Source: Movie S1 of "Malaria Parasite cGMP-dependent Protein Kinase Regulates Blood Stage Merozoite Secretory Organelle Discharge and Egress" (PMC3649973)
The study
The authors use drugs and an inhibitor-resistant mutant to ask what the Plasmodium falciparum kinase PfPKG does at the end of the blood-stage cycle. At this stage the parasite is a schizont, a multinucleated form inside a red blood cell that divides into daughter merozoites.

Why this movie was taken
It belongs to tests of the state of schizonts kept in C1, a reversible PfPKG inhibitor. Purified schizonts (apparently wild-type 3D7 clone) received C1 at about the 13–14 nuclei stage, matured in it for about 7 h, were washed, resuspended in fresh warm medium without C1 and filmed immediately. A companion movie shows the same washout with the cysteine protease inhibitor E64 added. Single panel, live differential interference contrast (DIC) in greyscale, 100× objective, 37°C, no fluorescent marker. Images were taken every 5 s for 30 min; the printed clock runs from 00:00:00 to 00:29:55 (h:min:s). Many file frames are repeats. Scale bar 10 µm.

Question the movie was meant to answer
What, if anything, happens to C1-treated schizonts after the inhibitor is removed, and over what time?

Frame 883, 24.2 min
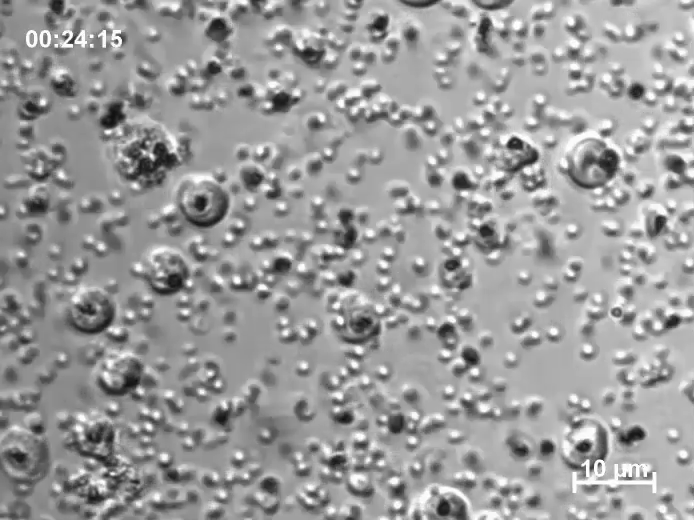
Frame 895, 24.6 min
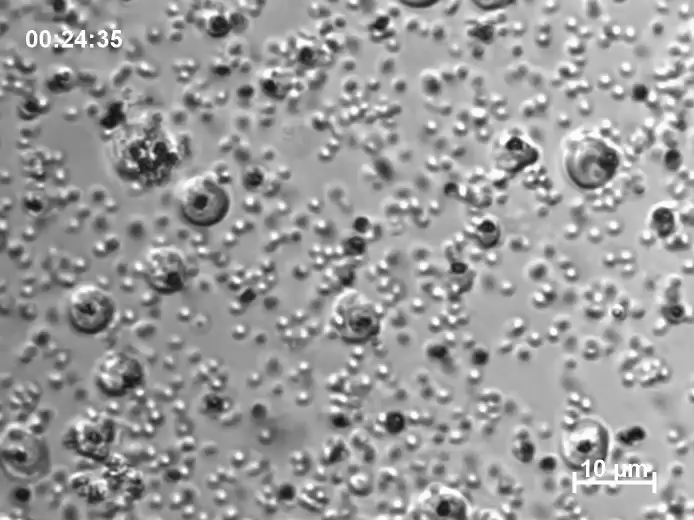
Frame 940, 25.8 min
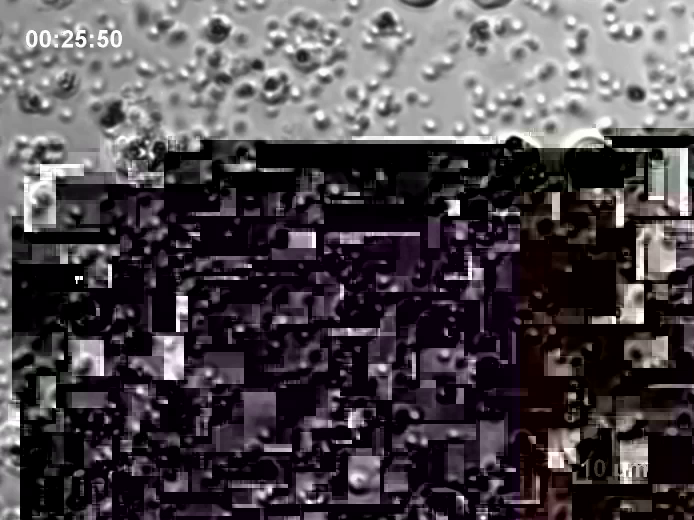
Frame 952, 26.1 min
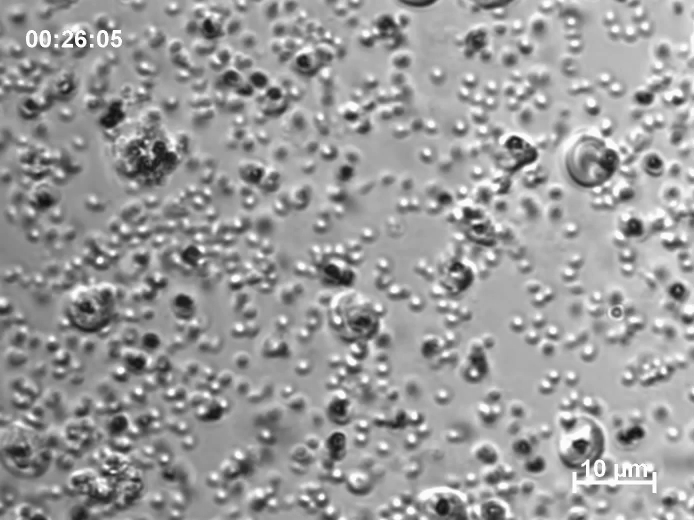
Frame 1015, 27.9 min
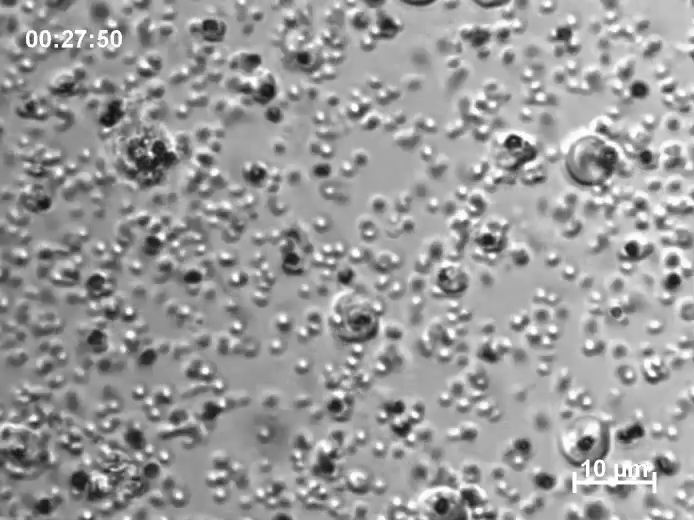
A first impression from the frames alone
The last five ruptures cluster in one region and in about 75 seconds. Seen: after a pause at 24:15-24:35, five schizonts on the left open between about 25:00 and 26:15, whereas the right half is largely emptied much earlier. Earlier neighbours often opened minutes apart, so simple contact triggering is weak. Inference: local inhibitor washout, temperature, or released proteases or other factors could synchronise nearby cells. With so few cells it may be chance.

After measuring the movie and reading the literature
Last five infected cells burst close together
After a drug block was lifted, the last five of 43 timed malaria-infected red cells to burst lay in one patch and opened within about a minute; this is closer together than shuffling predicts, but it is one patch in one movie and its cause is untested.

What could not be settled comes first. There is only one washout movie without E64, rupture was called by eye and not blind, and nothing in the film measures drug, temperature or released factors. The pattern can be described; its cause cannot.

The movie follows schizonts freed from a PKG block. I bracketed rupture of 43 schizonts on undamaged frames. The reader's description holds. After about a minute and a half without any scored rupture, five of the 43 opened in one patch on the left: the cell above the clump at 25.0-25.3 min, the triangular one and a third at about 25.5, the upper round one between 25.8 and 26.1, and the last round one by 26.3.

Five openings in 75 s is ordinary; earlier windows held eight and ten. The closeness of the five is less ordinary: p = 0.006 after searching all such windows. Over the field, 13 of 35 pairs closer than 10 um opened within 75 s, against 5.1 expected, and this survives uncertain times and a search over scales. So the first reader's view that contact matters little is not fully borne out, yet 22 of the 35 close pairs did not open together.

Several results go the other way. Seven of the 13 pairs belong to two groups, the last five and a row of four at 12.6-13.0 min. With both removed, 6 pairs remain against 4.1 (p = 0.22). Without the last five, wider distances show no excess. Shuffling within small regions gives p = 0.04-0.09. In the zaprinast movie neither of two close pairs opened together, though nine events decide little.

A one-way washout or heating gradient is poorly supported: without the last five there is no left-right trend, and the left had been opening since 12.7 min. Neighbour triggering is possible but weak: in the row of four, two cells already showed separate merozoites before any burst. I favour shared local readiness mixed with chance, as inference, with pure chance the main rival.

The source paper reports 85% egress within 30 min and bulk assays, without positions. The nearest paper I opened times egress after inhibitor washout; an older chamber study found no effect of density on release. My searches found no space-time map of egress. Blind timing of several washout fields at high and low density would settle it.

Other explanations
1. Chance plus choosing the pattern after seeing it: about 31%. For: one field; two groups carry it (6 vs 4.1, p = 0.22 without them); 3x2 regional shuffle p = 0.09; unblinded calls. Against: look-elsewhere p = 0.006, max-scale p = 0.0025.
2. Neighbour influence (mechanical push or released factor) advancing primed cells: about 12%. For: excess only below 10 um; cell 8 bursts first (461/463) with cells 3 and 6 by 475; cells 26-30, 25-26 and 23-25 are 8-10 um apart. Against: 22 of 35 close pairs did not follow; cells 7 and 8 committed beforehand; gone without two groups; 0 of 2 in S4. Direction and cause were not tested.
3. One-way washout or heat gradient: about 5%. For: plane p = 0.02. Against: rho -0.05 without the last five; the left third also opened from 12.7 min.
4. File artefact (frozen or corrupt frames): about 2% for the last five, which were seen intact and opened on clean frames. It does blur the 457-475 group, where the picture is frozen 463-473.

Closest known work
Nearest: PMC7365400 (opened in passages): ML10 or Compound 2 washout filmed by DIC; first egress about 17 min after washout, many within an 11 min window. Same: PKG release gives near-synchronous egress of a population. Left as new: only the positions, i.e. the late patch and the short-range excess in this one movie.
PMC1885441 (opened in passages): sealed chambers; cell density does not affect relative release rate over its range (data not shown). This weighs against contagion.
PMC3649973 (source, opened): percentage only.
PMC3564835 (opened): only a reference title on ionophore-induced synchronous egress of coccidia matched.
PMC13183284 (opened): no match for neighbour words.
PMC8382974, PMC4223073 (abstracts only): redox or acid cues can promote Toxoplasma egress; not neighbour-to-neighbour.

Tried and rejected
One-way gradient as the whole explanation: against (rho -0.05 without the last five). Burst in time alone: ordinary (p = 0.12). Frame damage: handled by clean-frame brackets and imputation. Repeat in S4: 0 of 2 close pairs, underpowered. Excess without the two groups: not significant. Correction to my first draft: the four openings at 541-553 are not all scattered; cells 5 and 20 are 9.7 um apart. Not run: blinded or automated calling, direction test, S3 timing, repeat washout fields (none published).

